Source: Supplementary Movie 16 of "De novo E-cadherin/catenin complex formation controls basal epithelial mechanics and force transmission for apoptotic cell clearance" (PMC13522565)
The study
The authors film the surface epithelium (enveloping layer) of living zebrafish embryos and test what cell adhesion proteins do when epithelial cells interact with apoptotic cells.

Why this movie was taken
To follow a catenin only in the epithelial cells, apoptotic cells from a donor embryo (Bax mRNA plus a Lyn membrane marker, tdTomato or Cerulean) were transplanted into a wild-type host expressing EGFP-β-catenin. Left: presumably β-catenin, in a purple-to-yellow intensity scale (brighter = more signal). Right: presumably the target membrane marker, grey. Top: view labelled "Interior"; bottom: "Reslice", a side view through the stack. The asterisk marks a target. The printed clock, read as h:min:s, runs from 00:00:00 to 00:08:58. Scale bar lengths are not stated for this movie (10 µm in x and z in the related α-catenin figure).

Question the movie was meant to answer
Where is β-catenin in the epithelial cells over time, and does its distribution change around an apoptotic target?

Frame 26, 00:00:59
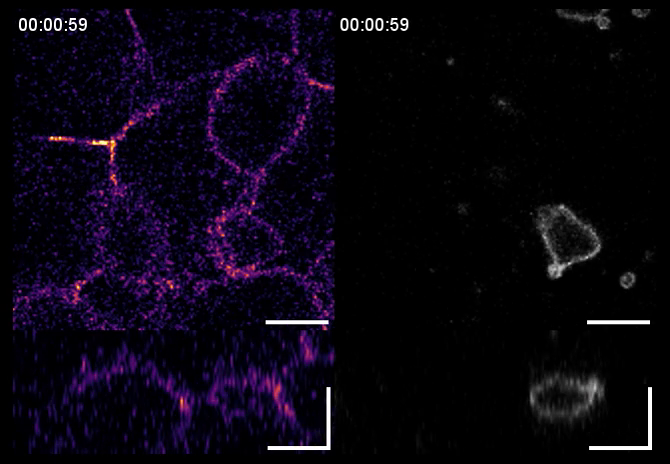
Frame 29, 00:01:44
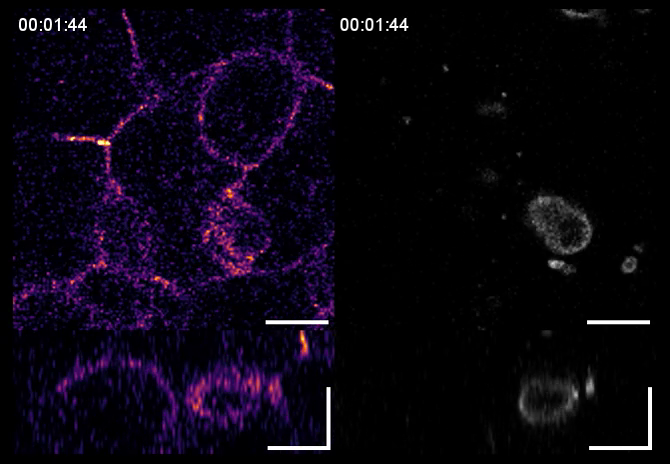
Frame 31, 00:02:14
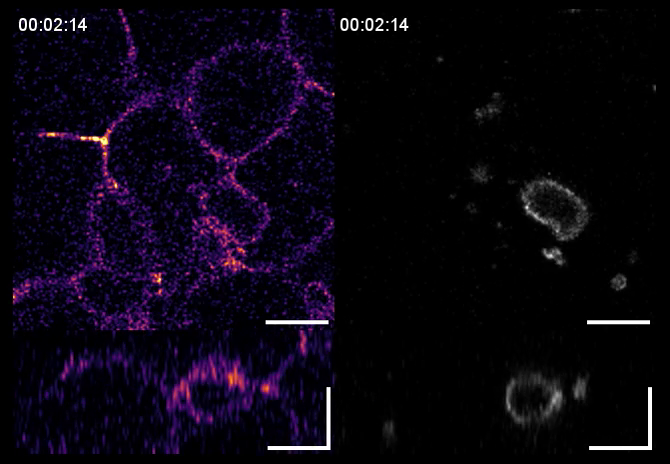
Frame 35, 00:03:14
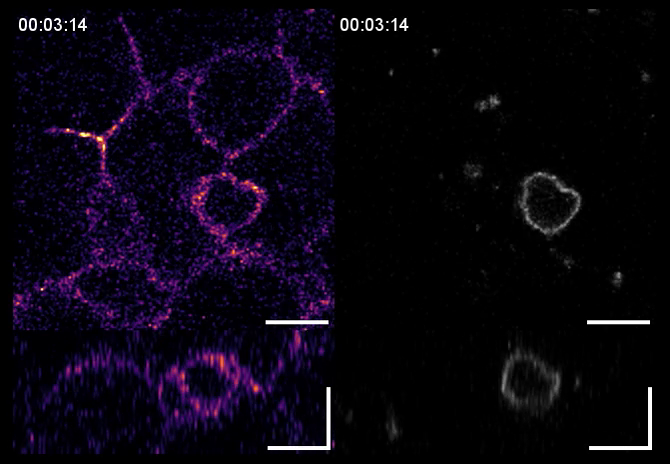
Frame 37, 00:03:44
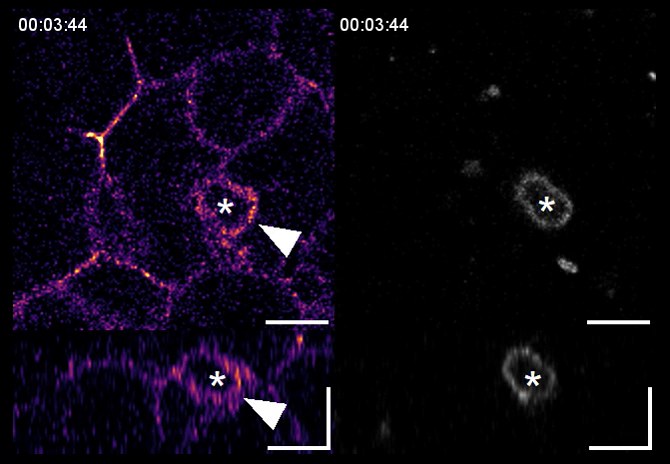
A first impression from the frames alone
Indentation and β-catenin patches switch to opposite sides of the target within about a minute. Seen: a notch on the lower-left side, beside a dense β-catenin patch, is deep at 2:29 and is relaxed by 2:59. A β-catenin stretch on the upper right is present at 2:59, a notch lies there at 3:14, and by 3:29 the notch has relaxed while a β-catenin arc remains. Inference: local host constriction may alternate around the cup, with catenin clusters outlasting each squeeze. The corpse could instead roll inside the cup, carrying one dent to another side, or its own cortex could contract. The earlier notes did not consider rolling.

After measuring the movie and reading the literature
Dying cell dents on opposite sides during engulfment
In one filmed event, while a fish skin cell swallows a dying cell, a dent about 0.6 µm deep disappears on one side and another is seen on the opposite side 45 s later, but the adhesion-protein patches do not simply switch sides and the movie cannot show which cell makes the dents.

What could not be tested comes first. This movie has no actin or host myosin, no inhibitor, no surface landmark and no full stack, and it is one event in one section. So the cause of the dents stays open.

The dents themselves are real (2 of 2). The target has a lower-left notch 0.86, 0.69 and 0.63 µm deep at 1:59, 2:14 and 2:29, gone (0.16 µm) at 2:44. An upper-right notch of 0.59 µm stands out at 3:14, against 0.11 µm one frame before and 0.17 µm one frame after. The finished round phagosome never exceeds 0.07 µm. The diffuse 1:59 frame measures dents on both sides, which speaks against a clean switch.

The β-catenin half is only partly right. A dense mass fills the lower-left notch, and an upper-right stretch is bright at 2:59, one frame before the notch there. But lower-left and upper-left signal stays as the upper-right rises; the upper-right signal then falls (70, 55, 49) and the arc moves to the lower right. The protein spreads round the cup; it does not switch sides. Patch before notch holds for 1 of 2 dents, patch outlasting notch for 1 of 2, and dent depth does not track β-catenin consistently round the outline (r from -0.39 to 0.73).

A timing offset limits same-frame comparison. On the round phagosome the β-catenin ring trails the moving donor ring by 0.38 frame (CI 0.27-0.51), about 6 s, so the channels were probably not taken together. At 3:14 the host arc seems to bridge over the notch, as if the corpse retracted by itself; the offset alone could create that picture.

In-plane rolling of one dent is unlikely, since each dent appears and fades in place with a nearly smooth outline between. Out-of-plane rolling, or a changing section through a tilted neck, remains open because the target rises.

I judge local squeezing or pushing by the host cup most likely (about 0.5), with corpse contraction (0.25) and sectioning (0.2) unresolved. The paper supplies the ingredients: β-catenin at the contact, pushing arms, cup myosin. Supplementary Fig. 5C skips 1:59-3:29, and I found no mention of dents. Macrophages are known to deform soft targets locally round the cup (PMC8585483); only the epithelial, in-embryo setting and the order of dents are added. None of 5 other movies shows the alternation; most sample too slowly, and in Movie 20 a myosin-ringed target is not dented.

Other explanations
1. Corpse-driven shape change (cortical contraction or blebbing), about 0.25. For: UR donor membrane moves in while the host arc stays put; section area falls from 66 to 48 µm² over 2:44-3:29. Against: that gap is within the reach of the channel offset; the LL notch is filled with host signal. Untested: donor myosin.
2. Changing optical section or a tilted neck, cut first at one side and then at the other, about 0.2. For: the donor reslice rises by roughly 25 px between 2:14 and 3:29 (bounding-box midpoints); 1:59 measures dents on both sides, as a waist would give. Against: the 3:14 outline is sharp with a crisp local notch. Untested: the plane depth is not stated and the full stack is not available.
3. One dent rolling with the corpse, about 0.05 or less in plane. Against: LL stays between 222 and 252° and fades in place, UR appears at 46°, and no dent deeper than 0.22 µm lies at any angle at 2:44 and 2:59. Untested: out-of-plane rolling.
4. Noise or compression: rejected for the 2:29 and 3:14 dents (±0.04 µm; phagosome control at most 0.07 µm); not rejected for the UR reading at 1:59, where the membrane is diffuse.

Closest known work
PMC13522565 (source, opened): same event; reports β-catenin recruitment, pushing arms and cup myosin; dents and their order not found.
PMC8585483 (opened at passages; nearest known): macrophage cups make discrete spots of target deformation around the cup rim through actin 'teeth', with late myosin II. Same: local deformation of a soft target during cup advance. Different: antibody-coated gel beads and macrophages, no cadherin or catenin, 3D force maps. Left as new: only the setting (epithelial cup, apoptotic cell, living embryo, n = 1) and the order of the two dents.
PMC12716991 (abstract only): low target cortical tension favours macrophage biting.
PMC12873970 (opening only): model of phagocytosis of deformable targets.
PMC7262594 (abstract only): two engulfment modes in Drosophila macrophages eating corpses.
Seven searches found no report of indentations changing sides with catenin patches.

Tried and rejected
Mask-based dents on frames 27-29 were inflated (up to 15.8 px) because debris joined the mask; replaced by ridge tracing. Dent depth against β-catenin by angle: r = 0.02, -0.11, 0.73, 0.66, 0.49, 0.13, -0.39 for frames 30-36, no consistent coupling; two of the higher values (frames 33, 34) fall where there is almost no dent. The host-donor gap at 3:14 looked like corpse retraction, but β-catenin at 3:14 overlays the 2:59 membrane, and β-catenin at 3:29 the 3:14 membrane, better by eye, and the phagosome calibration shows a channel offset. The early-phase shift-velocity correlation (r = -0.99, frames 30-36) agrees but is biased by uneven patches, so it is not relied on. Frame 37 is contaminated by the asterisk and arrowhead. Two scripts failed and were rerun.

